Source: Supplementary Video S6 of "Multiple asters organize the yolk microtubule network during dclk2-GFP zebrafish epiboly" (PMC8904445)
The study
The authors use light-sheet and confocal microscopy to examine how microtubules are arranged around the large spherical yolk cell of zebrafish embryos during epiboly, when the blastoderm and the yolk syncytial layer with its nuclei spread over the yolk towards the vegetal pole. They use the transgenic reporter line Tg(Xla.Eef1a1:dclk2a-GFP).

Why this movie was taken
It is part of the description of microtubule dynamics in the thin yolk cytoplasmic layer (YCL). The authors call the radial microtubule arrays in this layer YCL asters. A live dclk2-GFP embryo is filmed with no drug treatment mentioned. Green is dclk2-GFP, a microtubule-binding fusion protein that labels microtubules; there is no separate nuclear or membrane marker. Single panel, confocal laser scanning microscopy, one frame per minute for 4 h; printed clock 0 to 240 min. Scale bar 10 µm. The embryo's orientation in the frame is not stated for this movie.

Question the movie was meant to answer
What happens, if anything, to the shape, position and microtubule arrangement of the YCL asters as epiboly proceeds?

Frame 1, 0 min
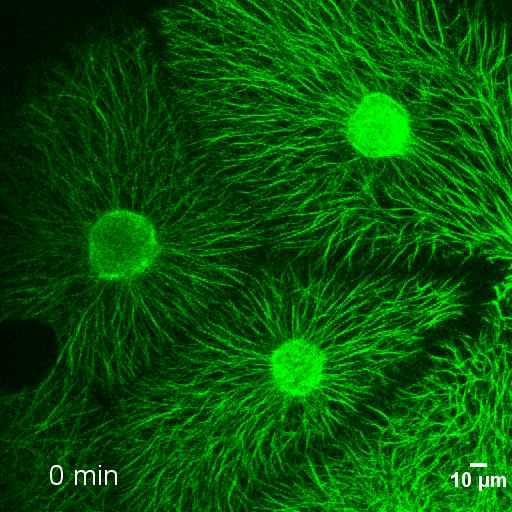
The yolk cell is a single giant syncytium. A thin cytoplasmic sheet, the YCL, wraps its yolk mass, and the external yolk syncytial layer (YSL) with its nuclei lies next to the blastoderm margin. In other work, yolk microtubules mainly form a longitudinal animal–vegetal array associated with the external YSL nuclei, and disrupting them delays epiboly moderately [PMC12912265]. Free-standing asters are therefore not the usual YCL pattern. Doublecortin can itself nucleate and stabilise microtubules in vitro [PMC7726794], so the dclk2 reporter may help create them. The movie asks whether they hold, deform, move or dismantle over 4 h.

At the start the YCL is already tiled with well-formed asters. Dclk2-GFP reports three complete arrays, each radiating from a round core about 33–42 µm across, with another dense array at their border. The microtubules reach many tens of micrometres; some arrays meet and overlap, while microtubule-poor corridors separate others, and a rounded gap about 44 µm tall lies beside the dimmest. The asters are not symmetric: the brightest one sends long, bent bundles that converge to one side, suggesting crowding, cytoplasmic flow or pulling.

The cores are rich in dclk2-GFP, and the dimmest has a brighter rim. In cross-sections of another aster from this study, the centre is a half-sphere where the microtubule sheet dips into the yolk, so these cores are probably such pockets cut by the section rather than nuclei or centrosomes. This movie has no marker to confirm that, and dclk2 does not reveal microtubule polarity.

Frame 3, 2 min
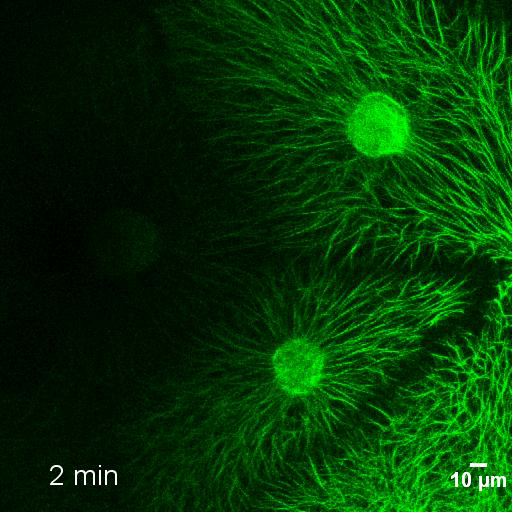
The asters appear to hold their architecture over these two minutes, although one almost drops out of view. Its microtubules and core fade together within a minute, with no sign of fibres shortening from their tips or the core shrinking. The loss is graded and crosses aster borders: the neighbouring arrays dim on the sides facing the lost one, while their far sides remain crisp. Dismantling of one aster should follow that aster's own boundary, so the curved yolk surface has more likely tilted or sunk out of the thin confocal section. Local depolymerisation is not strictly excluded.

Where the YCL stays in focus, the cores barely move and the long bundles keep their bends and gaps. The array is therefore stable on this timescale, even if individual microtubules turn over within it. The fading core persists as a faint disc after its fibres are lost, so it probably extends deeper than the thin microtubule sheet, though out-of-focus light could contribute.

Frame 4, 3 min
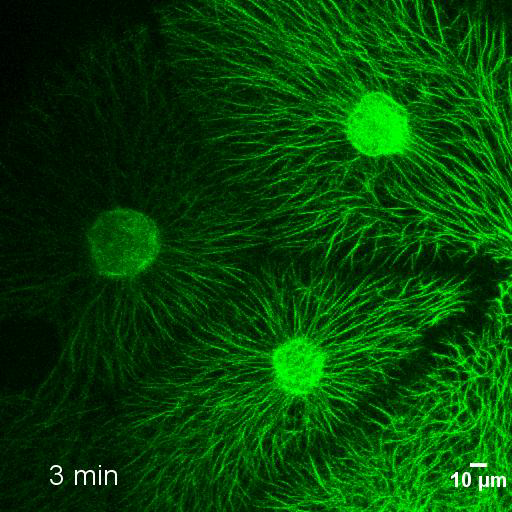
The faded aster was never dismantled: within one minute its core regains about 80% of its starting brightness and its radial array about 60%, in the same place and at about the same size. Microtubules some 60 µm long reappear along their full length. Regrowth from the core would have to outpace typical microtubule elongation (roughly 10–20 µm/min in other cells) several-fold, and no short intermediate array is seen. The neighbouring asters also brighten again on their facing sides, while their far fibres keep the same bends. This makes the depolymerisation I left open at 2 min very unlikely; the YCL or embryo probably moved briefly out of the optical section and is returning.

With the array visible again, its fibres run out from the core's edge and curve into the territory between asters, where they approach and partly interleave with a neighbour's fibres. The core itself has a brighter rim around a mottled interior, which favours a microtubule-lined pocket or coated body over a uniformly dense microtubule mass.

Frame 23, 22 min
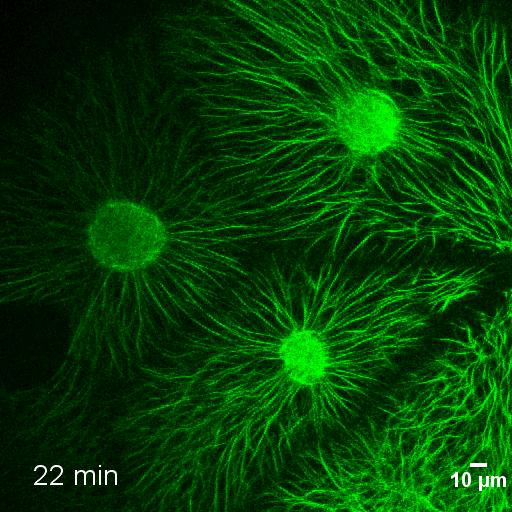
The asters persist as separate units, but their microtubule meshwork is opening. In the upper aster the fibres stand out more sharply against darker gaps: the gap-to-fibre brightness ratio falls from about 0.43 to 0.35. The number of fibres crossed per length changes little, falling slightly on one side of the core and not on the other, and their apparent width is unchanged, so marked thickening is not yet shown. Loss of a fine background mesh, early lateral bundling or a small focal shift could produce this. Doublecortin-family proteins can bundle microtubules, so the reporter itself might favour it. The dimmest aster first brightens beyond its starting level by about 5 min and then fades again in place, another sign that depth in the section sets its brightness.

The cores also creep steadily, each by about 5–6 µm, but not in parallel. The upper core closes on the other two by roughly 6–8 µm, while those two keep their spacing. Whole-embryo drift would not change these distances, so the YCL is probably deforming locally, through cytoplasmic flow or unequal pulling on the arrays; tilt of the curved surface could add a little. The microtubule-poor corridors between asters persist, so the asters are not merging.

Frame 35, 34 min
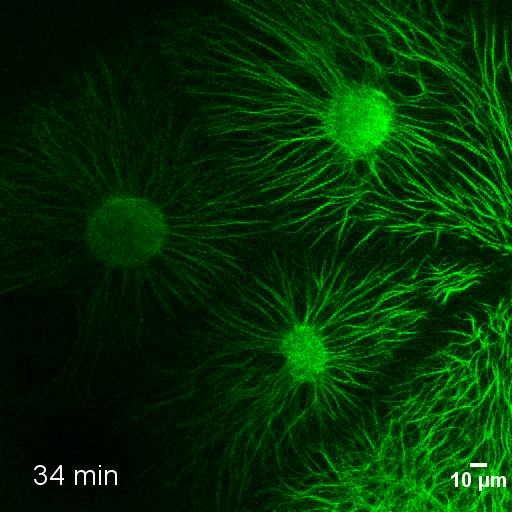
The asters keep their identities, and the YCL goes on deforming slowly around them. The upper core moves another 5 µm or so (about 0.4 µm/min) toward the dimmest aster, while the place where its long bundles converge on the opposite side stays put. The other two cores hold their spacing, so this core is shifting relative to its own array's far end. Cytoplasmic flow or unequal pulling could do this; dclk2 cannot say which.

Small microtubule-free pockets beside the upper and lower cores become clearer, bordered by curved bundles. Fibres are probably being pushed around an inclusion or sorted into bundles.

The dimmest aster and the nearest half of the lower one fade steadily, again across aster borders, without visible tip shortening. The dim core loses its bright rim, and the upper core darkens on the same side. A slow change in the depth or tilt of the YCL in the section explains this better than disassembly, though slow depolymerisation is harder to exclude than in the earlier brief dropout.

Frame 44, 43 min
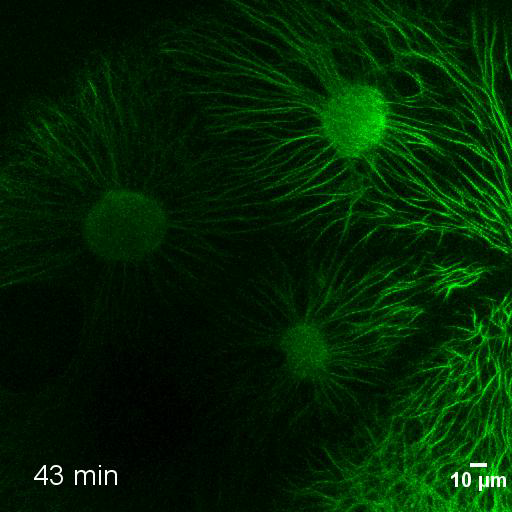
The asters hold their layout while the fade spreads from the dimmest aster into the lower one, and its pattern argues further against disassembly. The lower aster loses brightness steadily in its core and in the fibres facing the dim one, yet its fibres toward the dense array keep their length, bends and clear corridor. Meanwhile, the outermost fibres on the dim aster's far side sharpen. Outer fibres sharpening while those nearer the core fade suggests the curved YCL is shifting through the optical section, rather than losing polymer; some local depolymerisation could be hidden.

Both fading cores remain well-outlined, smooth discs even where their fibres vanish. This strengthens the idea that each core is a body reaching deeper than the microtubule sheet, with diffuse dclk2 inside; its identity is still open.

The upper core creeps about 3 µm further toward the dim one, slightly slower than before, while the lower core barely moves. Slow, uneven deformation of the layer therefore continues.

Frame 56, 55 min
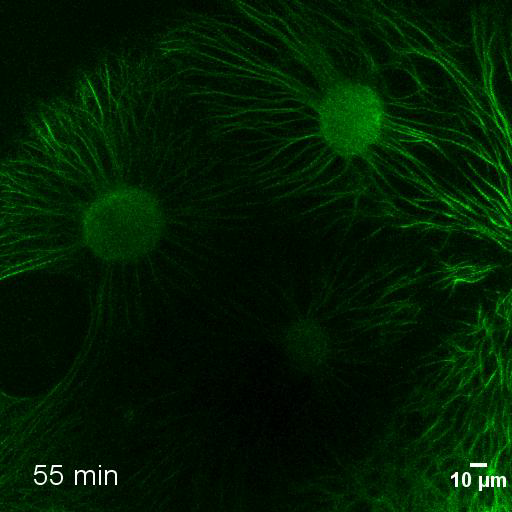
The asters are not being dismantled: the dimmest one recovers its far-side array as the lower one fades. Its outer fibres brighten in place without regrowing from the core, while fibres of all three asters facing the middle of the group dim, and the dense array fades from its near side. What remains sharp is roughly a ring around that middle, as expected if a curved YCL is shifting through a flat optical section. The lower core now fades along with its fibres, so it probably has limited depth; local depolymerisation could still be hidden.

As the dimmest aster's far side returns, its bundles prove to sweep around the rounded, microtubule-poor gap that has been beside it since the start, continuing for roughly 100 µm. The gap has grown from about 44 µm tall at 0 min and 55 µm at 22 min to some 74 µm now, while its edge moves toward the aster. It may be a hole opening in the microtubule sheet, with bundles gathered along its margin, or fibres diverted around a yolk inclusion or bulge; dclk2 cannot tell these apart.

The upper core drifts another 2–4 µm, but the dimmest core drifts similarly, so their approach has nearly stalled.

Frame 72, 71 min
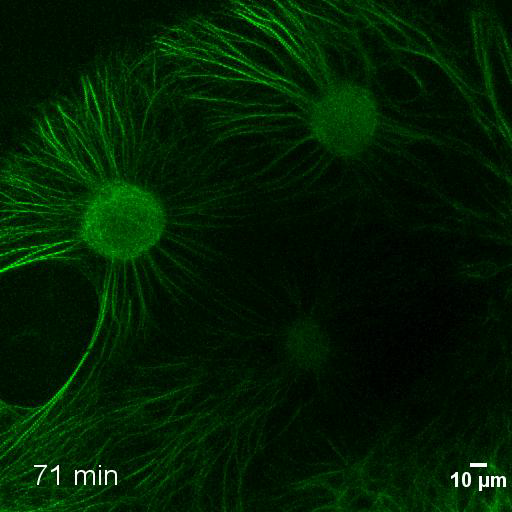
The YCL asters keep their architecture as the layer apparently goes on tilting through the optical section. The dimmest aster recovers its array almost all the way round, while the upper aster loses its long converging fan and the neighbouring dense array largely disappears. Both changes are gradual and reciprocal. The fan dims along existing paths without retracting, and the upper aster's opposite bundles brighten, so whole-aster disassembly is unlikely. Some loss within the fan could still be hidden.

The recovered core again shows a dclk2-rich rim, so its earlier loss was probably a matter of depth, supporting a microtubule-lined pocket or coated body. The lower aster's fibres toward the microtubule-poor gap also emerge, while its core stays faint.

That gap now measures roughly 80 µm tall, with bundles tightly lining its edge; a widening hole in the microtubule sheet, a growing bulge or a different slice through a rounded inclusion would all fit. The upper core moves another 3–4 µm, narrowing its distance to the recovered core by 4–5 µm, so the approach has resumed, though tilt may contribute.

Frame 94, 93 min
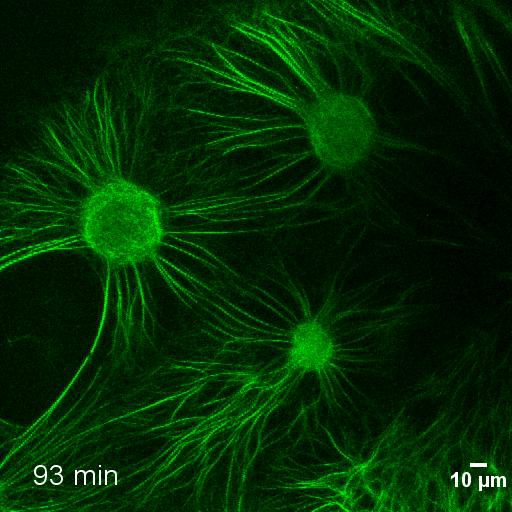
The lower aster returns with its core and array, so its long fade was not dismantling. Fibres brighten along their existing curved paths from about 75 min and most strongly after 82, without growing out from the core; the dense array returns with them. The upper aster's fan dims further, again fitting a YCL tilting through the section. The returned core is bright throughout but only about 25 µm wide and rimless, probably a slice near the top of a coated body, though true shrinkage is possible.

In the recovered region, bundles from the asters meet and seem to run core to core. One bends sharply beneath the upper core, which moves about 7 µm, now mostly toward the lower aster; tension or flow could explain this. The upper aster's remaining fibres gather into fewer, thicker bundles. The microtubule-poor territory lengthens by roughly 10 µm, and its bordering bundle straightens and kinks, consistent with continuing local deformation.

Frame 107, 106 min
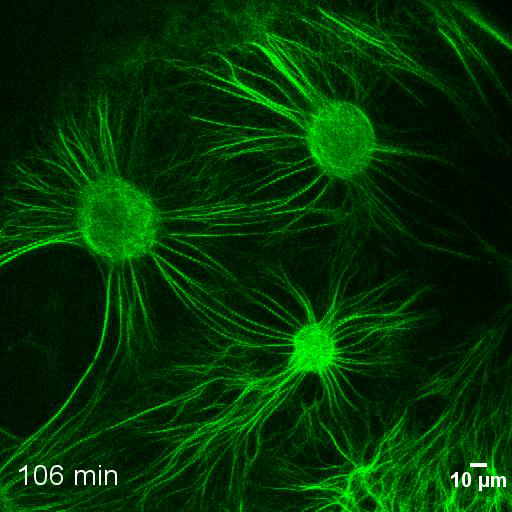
The asters are still separate, but the YCL keeps deforming between them. The upper core advances about 5 µm toward the lower aster, steadily rather than in a jump, while the dimmest-earlier core moves about 3 µm away from it. Those last two, whose spacing once held, are now roughly 5 µm farther apart. Such unequal motion suggests local flow or pulling rather than drift, though tilt may contribute.

The lower aster's fibres on its far side, the dense array and parts of the upper aster's lost fan brighten along extended paths without visible outgrowth from the cores. This supports the fan having been largely hidden by depth rather than dismantled.

Within the upper aster, two bundles now join at a sharp Y-shaped kink, probably through lateral zippering; dclk2 itself may favour this. The bundle bordering the microtubule-poor territory loses its kink and bows outward by about 4 µm, as if pushed by a bulge or slackened. The bundles linking the upper and dimmest-earlier cores persist, and that spacing barely changes, so they could be a mechanical link, but this is untested.

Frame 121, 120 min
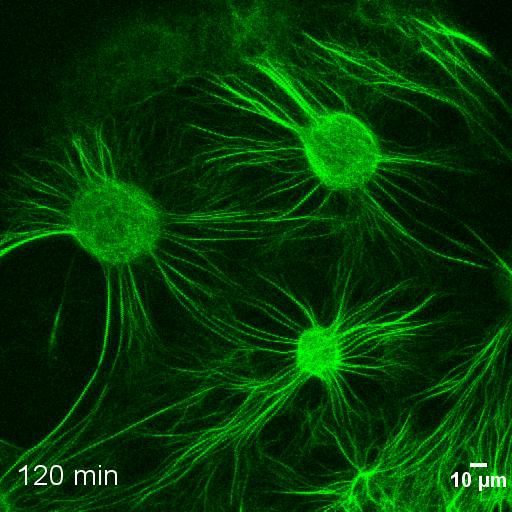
The upper aster keeps travelling as a unit, and its core may now be under tension. The core moves steadily about 7 µm toward the lower aster, which itself retreats 3–4 µm, so their gap closes by only about 4–6 µm. On the trailing side, the thick bundles straighten, and the core is drawn into a blunt corner where they insert. The earlier Y-shaped kink is gone too. Anchored or dragging bundles resisting the core's motion would explain this; untangling by sliding or depolymerisation could also remove the kink.

Behind the upper and dimmest-earlier asters, a hazy, dclk2-bearing cytoplasm comes into view from about 110 min, with the first dark round inside it by about 114 min. It is probably the advancing YSL.

The upper aster's fan brightens again toward its old convergence point, further evidence that it was hidden, not dismantled. The dimmest-earlier core widens from about 46 to 51 µm and loses its crisp rim, while its far fibres appear shorter. A changed section through a pocket and true enlargement of that pocket both fit, and some fibre shortening is possible. A faint bundle also emerges inside the microtubule-poor gap, so that region is not strictly fibre-free.

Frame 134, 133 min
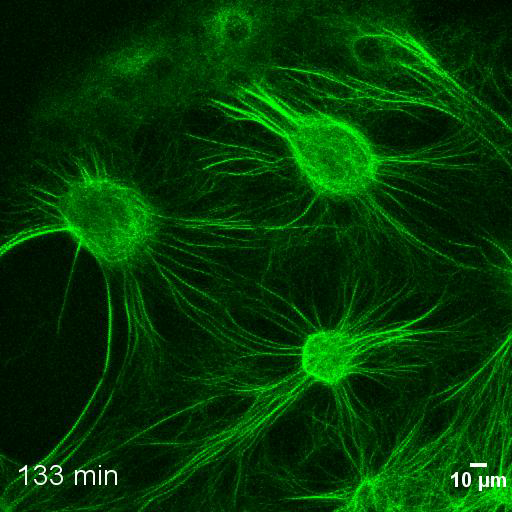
The upper core is being drawn into a teardrop, which strengthens the case for load on its trailing bundles. It lengthens steadily toward their insertion from about 45 to 55–60 µm, with little change in width, so the structure appears deformable. A different oblique slice could contribute. The visible bundles shorten by roughly 10 µm; active shortening, sliding or their ends leaving the section would all fit.

The dimmest-earlier core also points toward its thick curved bundle and partly regains its rim. It moves about 5–8 µm away from the lower core, which moves oppositely, widening their gap by roughly 10 µm. The upper core's approach to the lower one stalls, so the layer is stretching unevenly.

Behind these two asters, the hazy cytoplasm brightens further and now holds several dark-centred, dclk2-rimmed rounds up to 20 µm wide, one wrapped by bundles. They are very probably YSL nuclei: in another embryo of this study, dclk2-excluding rounds of the same size stud the YSL as it spreads over the asters from the blastoderm margin, and in wild-type embryos YSL nuclei appear as unlabelled discs surrounded by microtubules [PMC12912265]. The faint fibre in the microtubule-poor gap now visibly joins the dimmest-earlier core.

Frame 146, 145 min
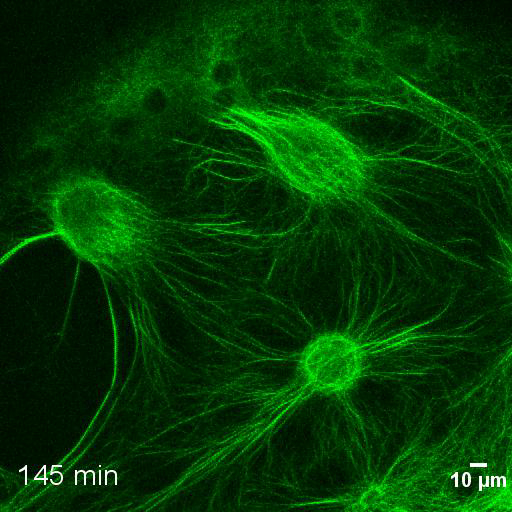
The upper aster reverses course and its core keeps stretching, so pulling by its trailing bundles now seems likelier than passive drag. The core slips about 8–10 µm back toward them and draws out to roughly 65–70 µm. Its rim gives way to long fibres running over its surface into the bundles, as if the section grazes a microtubule cage. The free part of the bundles shortens by about 10 µm, though their insertion spreading over the core, flow or tilt could also explain this.

The lower core widens from about 32 to 35 µm, continuing a steady increase from 26 µm at 93 min, and its rim sharpens around a darker centre. A section moving toward the pocket's mouth or real widening of the pocket would both give this. Its gap to the dimmest-earlier core grows by another 8–10 µm, while that core's short far-side fibres blur in place.

The hazy YSL cytoplasm advances on the asters, one rimmed nucleus-like round covering about 28 µm (over 2 µm/min), faster than any aster core.

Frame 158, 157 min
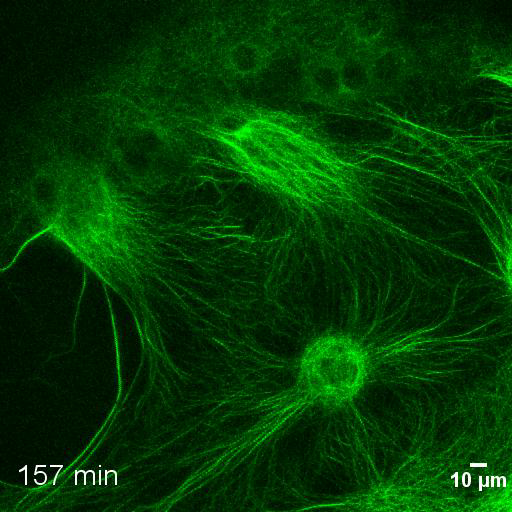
The YSL-like cytoplasm now reaches the back of the asters, and the upper core is packed against it rather than stretching further. That core shifts about 10 µm toward its insertion, while the pointed apex comes forward by a similar amount and the free trailing bundles nearly disappear. Shortening bundles and advancing cytoplasm would both fit, so steady pulling, which I favoured at 145 min, is only part of the possible explanation. Fibres run along the body as a cage, but its leading edge blurs.

The dimmest-earlier core loses its rim into the haze as a dark round comes to lie beside it, and its thick bundle and the faint one become wavy, suggesting slack or compression.

The rounds move independently: one travels nearly 30 µm into the gap between these cores, another about 13 µm sideways and back. One briefly abuts a bundle's end. This fits individually moving nuclei, though flow remains possible.

The lower core now shows a clear shell around a darker interior, further evidence for a coated body.

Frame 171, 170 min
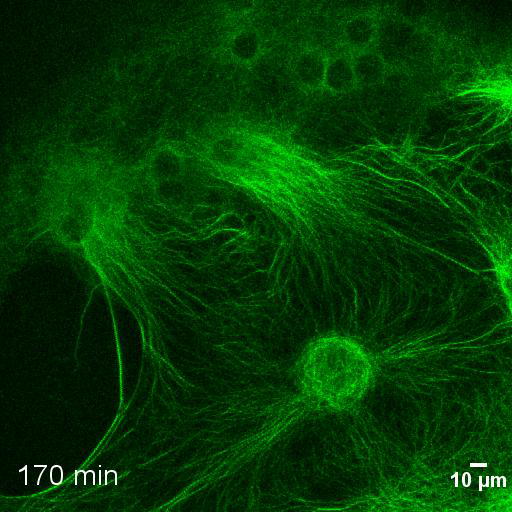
The asters are coming under compression, or losing tension, as the YSL-like cytoplasm crowds them. From about 164 min, bundles running from the upper aster toward its old convergence point go from nearly straight to wavy, and fibres between the upper and dimmest-earlier cores curl into sharp bends. One wavy bundle now seems to end freely, and a small spiky tangle forms where others cross. Buckling between converging attachments would explain this; motor-driven sliding or detachment could also. One long bundle stays mostly straight, so slackening is local.

The upper core loses its pointed apex and outline, leaving a brush of fibres with a dark round at its back. The pulling I favoured at 145 min therefore gains no further support. Haze also covers the other core as its thick curved bundle fades out between about 163 and 170 min and a dark round settles just behind its apex, so burial or disassembly is possible.

A pair of rounds moves about 15–20 µm toward the upper core, while others shift sideways or away, so they are not simply carried by one advancing front. The lower core, farther away, stays put, its shell widening from about 39 to 42 µm. That width has risen steadily since about 93 min, so the pocket itself may be enlarging, as another aster does in this study; a shifting section remains possible.

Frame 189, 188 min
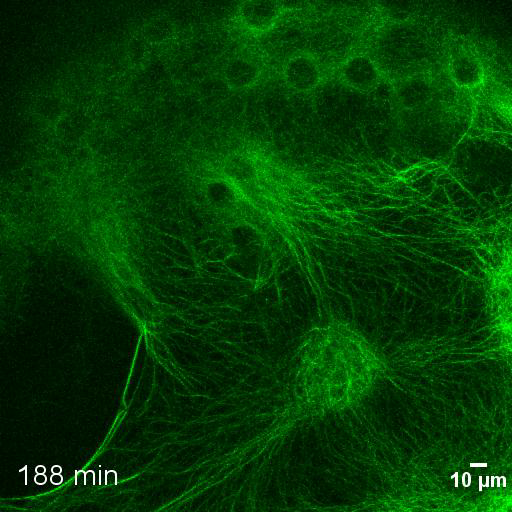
The YSL-like cytoplasm is now entering the asters, which are being remodelled rather than simply compressed. The two dark rounds beside the upper aster travel steadily, about 35 and 50 µm, and the leading one pushes into the curled fibres between the cores. Movement at 2–3 µm/min along aster fibres would fit microtubule-based transport of YSL nuclei, but flow could also carry them.

The dimmest-earlier aster's apex advances 30–40 µm along its long bundle, whose free part shortens by about 25 µm while the far bend stays put. The dark round behind the apex follows and narrows into a spindle, as if drawn or squeezed into it. Pulling on an anchored bundle or pushing from behind would both fit.

The spiky tangle zips into one thick bundle by about 182 min, then its link to the neighbouring array thins, leaving a frayed tuft. Zippering followed by slippage or disassembly is likely, though depth may contribute.

The lower core's shell gives way to a fibre cage, with a corner at its bundles, as the upper core's did earlier; this supports a microtubule-coated body.

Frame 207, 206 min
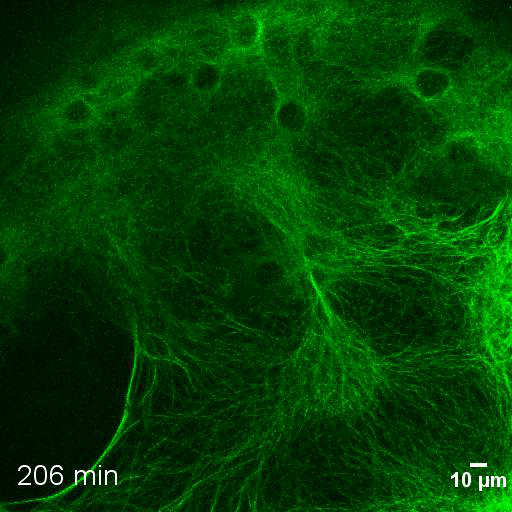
The upper and lower asters are becoming mechanically or structurally linked, and dark, nucleus-like rounds now travel along that link. Parallel bundles from the upper aster draw together into one cord by about 197 min, probably by zippering. Two rounds slide about 55 µm along this side, at 3–5 µm/min, converging on the cord, while the third moves only about 25 µm. At about 201–205 min at least one of the two passes across the cord, losing contrast as it does, and by 206 min it is outlined on the far side, in the fibres running toward the dense array. Such directed motion along fibres fits microtubule-guided movement; in other work, YSL nuclei need an intact microtubule network to move vegetally [PMC12912265]. Flow could still align fibres and carry rounds too.

The lower core barely shifts, but its cage tapers toward the cord and loses its outline, suggesting traction or remodelling. Rounds in the hazy cytoplasm spread apart by roughly 20–40 µm in different directions, so one bulk flow cannot explain them.

The tuft's link is gone by 191 min; it curls, shrinks to a star and vanishes by 203 min, as if released from tension and then disassembled or hidden. The dimmest-earlier aster's apex stops advancing as its body fades.

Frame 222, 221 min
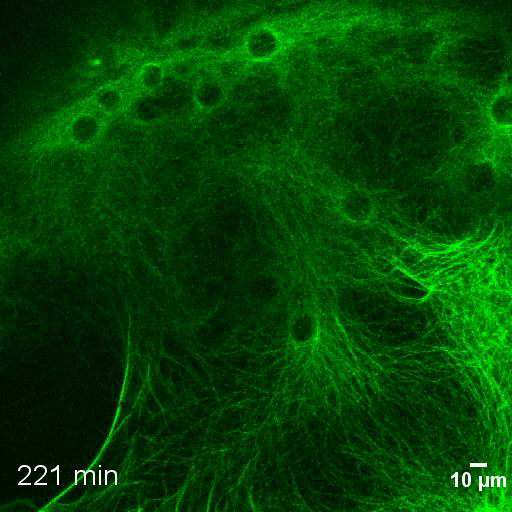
The cord linking the upper and lower asters is coming apart as a nucleus-like round lodges at its lower end. The cord shortens and spreads into a Y by about 211 min. A round appears in its fork and settles within about 7 µm, and the lower aster's fibres now fan out from beside it. The round could have wedged the bundles apart, or the cord could have unzipped and left room for it. The link in my last note was therefore transient.

Another round travels about 65 µm toward the dense array, speeding up from roughly 3.5 to 5–6 µm/min, while those in the YSL-like band shift only 10–13 µm. Such selective, directed movement again fits YSL nuclei guided along microtubules, though local flow remains possible.

The long fibres joining the upper aster to the dense array give way to thick, kinked bundles bordering gaps, as the array's edge advances roughly 20 µm. The round that had crossed the cord moves about 30 µm into these fibres by 214 min, and they bow around it; by 218 min their ends near the upper aster have pulled back into a brush. Nuclear intrusion may therefore add to detachment or buckling; depth could hide surviving fibres.

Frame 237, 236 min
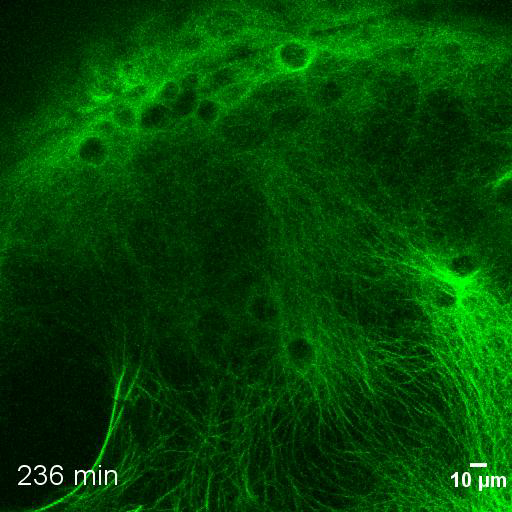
The dense array reorganises around an invading nucleus-like round, while of the other three arrays only the lower one keeps a clear fan. The round travels about 70 µm into the array, at 6–7 µm/min at first and nearer 2–3 µm/min once among the fibres. As it enters, the kinked bundles at the array's edge gather into a bright focus between it and a second dark round. Finer fibres trail back along its route, and others run deeper into the array. Probably microtubule motors draw a YSL nucleus in and collect fibres around it; a nucleus-associated organising centre, or simple compression by the moving body, could also make the focus.

The upper aster is reduced to faint, diffuse strands, and the dimmest-earlier one to the bundles beside the microtubule-poor gap; both lost most visible fibre texture as the YSL-like cytoplasm overran them. Disassembly or burial beneath that cytoplasm would look alike here.

The YSL-like band and its rounds advance about 10–20 µm, with its nuclei crowding closer and bright, ruffled folds appearing along its rear edge. The round in the lower aster's fork advances 14 µm, matching the band's pace rather than the faster one. This suggests bulk advance plus selective transport.

The bundle bordering the gap loses about 30 µm of its bright upper end, leaving faint, splayed fibres, while a neighbouring bundle draws alongside. Unbundling, disassembly or depth could explain the loss.

